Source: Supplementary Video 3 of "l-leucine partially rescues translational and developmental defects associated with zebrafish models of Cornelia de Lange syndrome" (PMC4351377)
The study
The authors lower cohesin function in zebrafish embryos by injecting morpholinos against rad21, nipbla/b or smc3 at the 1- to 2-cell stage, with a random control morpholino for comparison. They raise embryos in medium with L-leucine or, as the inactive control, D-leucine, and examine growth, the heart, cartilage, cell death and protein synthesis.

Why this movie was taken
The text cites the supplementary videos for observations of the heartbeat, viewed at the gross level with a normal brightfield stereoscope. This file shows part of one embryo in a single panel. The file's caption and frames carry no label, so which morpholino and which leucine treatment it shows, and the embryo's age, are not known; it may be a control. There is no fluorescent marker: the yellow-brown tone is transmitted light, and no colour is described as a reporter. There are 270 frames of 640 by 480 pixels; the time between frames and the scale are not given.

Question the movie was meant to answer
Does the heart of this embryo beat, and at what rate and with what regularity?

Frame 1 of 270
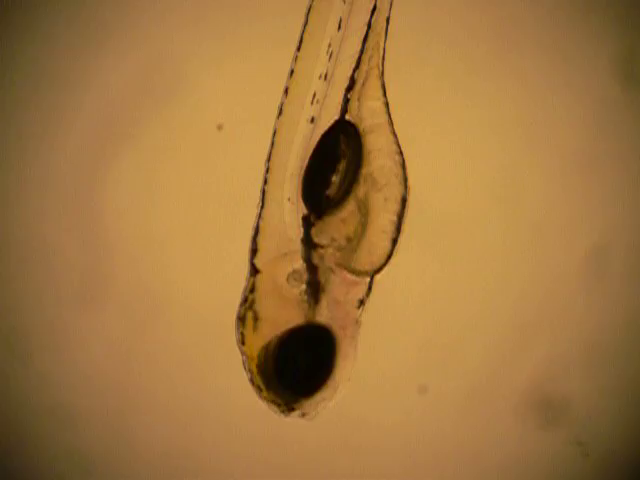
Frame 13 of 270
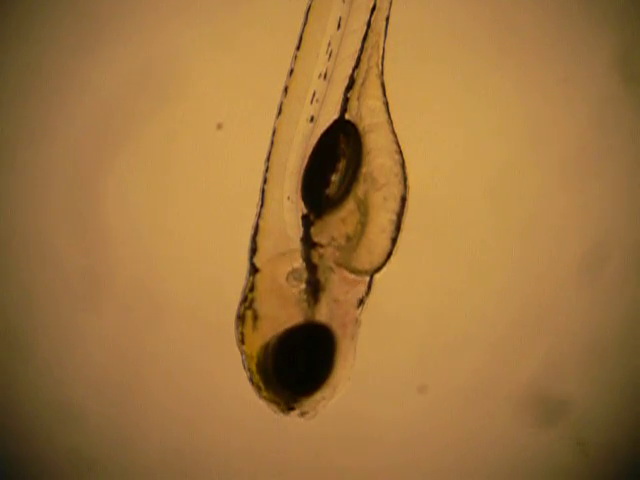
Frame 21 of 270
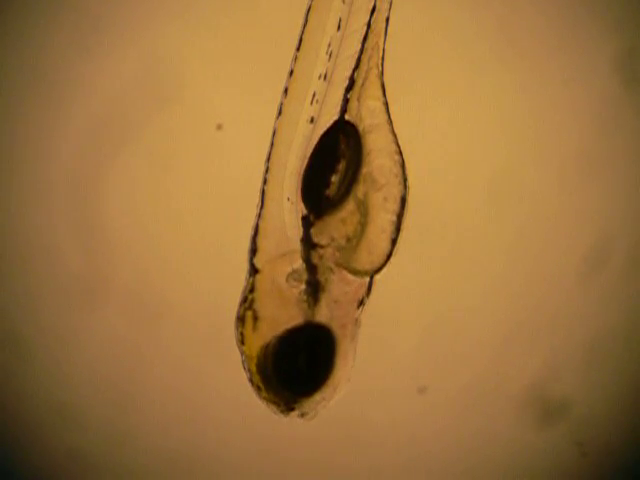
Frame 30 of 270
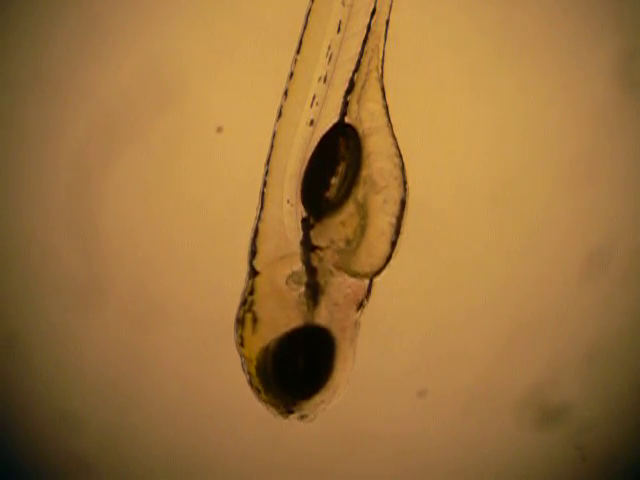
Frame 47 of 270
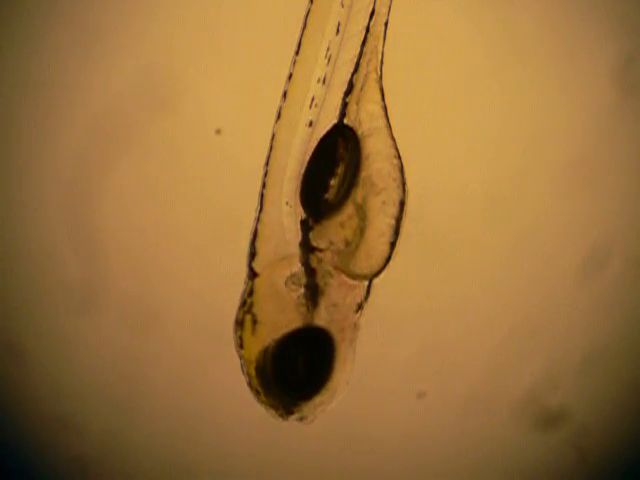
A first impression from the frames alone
This recording was found to be identical to Supplementary Video 1, so the pair is not two animals. The earlier comparison of files found Videos 1 and 3 the same frame for frame, and Videos 2 and 4 the same as each other. This cannot be seen in this movie alone. If the text uses the pairs for different conditions, the visual comparison would have no independent animals; repeated citation or an upload error are both possible. It also means the lack of pericardial swelling here must not be counted twice.

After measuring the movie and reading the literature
Two pairs of supplementary heart videos are identical
Supplementary Videos 1 and 3 of this zebrafish study are the same recording of one embryo, and Videos 2 and 4 are the same recording of another, so these four files hold two recordings rather than four.

First, what could not be tested: why the files repeat, and whether two conditions were meant. No label, container hash or publisher copy was available, and Videos 8 and 9 could not be opened.

The heart videos are offered as examples of slow heartbeat in zebrafish embryos with reduced cohesin, with or without L-leucine. What they can show depends on how many animals they contain.

Seen. Video 3 and Video 1 are one recording: 270 of 270 frames are equal in every pixel. Videos 2 and 4 are also one recording, 210 of 210 frames. These are 2 of the 21 pairs among seven files; the other 19 pairs share no frame. This is not a likeness between siblings. No frame repeats within a file, a one-frame shift breaks the match, and about 37% of empty-background pixels change between successive frames. Even two recordings of the same fish could not agree like this.

The embryo in Videos 1 and 3 has no pericardial swelling and looks like the 4-5 day controls in Figs 1A and 8A. Whether it is a control is inference, and the caption names only morphants. The embryo in Videos 2 and 4 has a large swelling. Each should be counted once. A rhythm appears in the heart patch of Video 3, but the signal is weak beside background changes, so I claim no rate or regularity.

The first reader's wider concern is only partly supported. It is shown that the pair is not two animals. It is not shown that one animal illustrates two conditions: the text cites the videos as a group, and one sentence captions them all. Videos 5, 6 and 7 are three further distinct recordings; I did not test that they are three different fish. The leucine claim rests on Fig. S7, with 102-106 embryos per group, and nothing here bears on those counts.

Untested cause. A two-clip batch uploaded or ingested twice fits the A, B, A, B order and exact copies best, at about 65%. Intended repetition and mislabelling remain. The nearest case in print is a corrected duplicate of one supplementary video (PMC9341042); simple duplication in figures is the class most likely to be honest error (PMC4941872). One search found no correction of this paper.

The finding is real and useful to anyone reusing these files. It is a file matter and says nothing new about cohesin, leucine or the heart.

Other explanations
1. Intended repetition, for example the same two clips shown in two comparison sets: about 18%. For: the embryo in Videos 1 and 3 looks control-like, with a straight body, slim yolk and no pericardial swelling, as in the 4-5 dpf controls of Figs 1A and 8A. Against: the swollen embryo is repeated too, and the caption mentions only rad21 and nipbla/b morphants with or without leucine.
2. One recording stands for two conditions through mislabelling: about 12%. For: the caption's four categories would fit four files. Against: no text, caption or frame assigns a condition to a number, so it cannot be tested. Nothing measured bears on intent.
3. Error confined to this decoding pipeline: about 5%. Against: each file was requested by name, and Videos 5 and 6 opened the same way decode to different content. Only the publisher's files would settle it.
4. Two separate look-alike recordings: excluded by noise-level identity.

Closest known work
Nearest: PMC9341042 (opened), a formal correction saying supplementary video 9 was mistakenly duplicated as video 10. Same: one recording under two video numbers. Different: labelled conditions, one pair, corrected; here two pairs, no labels, no correction that I found.
PMC4941872 (opened in passages): visual survey of 20,621 papers; 3.8% had problem images, simple duplications were 230 of 782 problem papers and the class most likely to be honest error. It requires that duplicates purport to show different conditions, which cannot be shown here; the passages read concern figures, not videos.
PMC3201921 (opened in passages): pericardial edema in nipbla/b morphants, controls like uninjected embryos. Bears on appearance only.
PMC4351377 (source, opened): does not mention it.
Left as new: only the fact that these two particular pairs are identical.

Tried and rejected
Chance resemblance: rejected. Mirrored, rotated or partly shared reuse among Videos 1-7: no exact frame shared outside the two pairs and no flip matches; cropped or rescaled reuse was not tested. Frozen or looped frames within files: none.
Measurements that did not help: an automatic whole-frame heart-rate search locked on drift or background in Videos 2 and 6, and for Video 3 its hits were split between the heart and a dark image corner. A heart patch in Video 3 peaks at 0.085 cycles/frame with only 51% of its power there and uneven peak intervals (12.19, SD 2.72 frames), and an empty-background patch varies more in size (SD 1.09 against 0.89), though without that peak. I therefore claim no rate in time and no regularity. It is not evidence on the duplication either, since identical files must give identical traces. Videos 8 and 9 could not be opened.

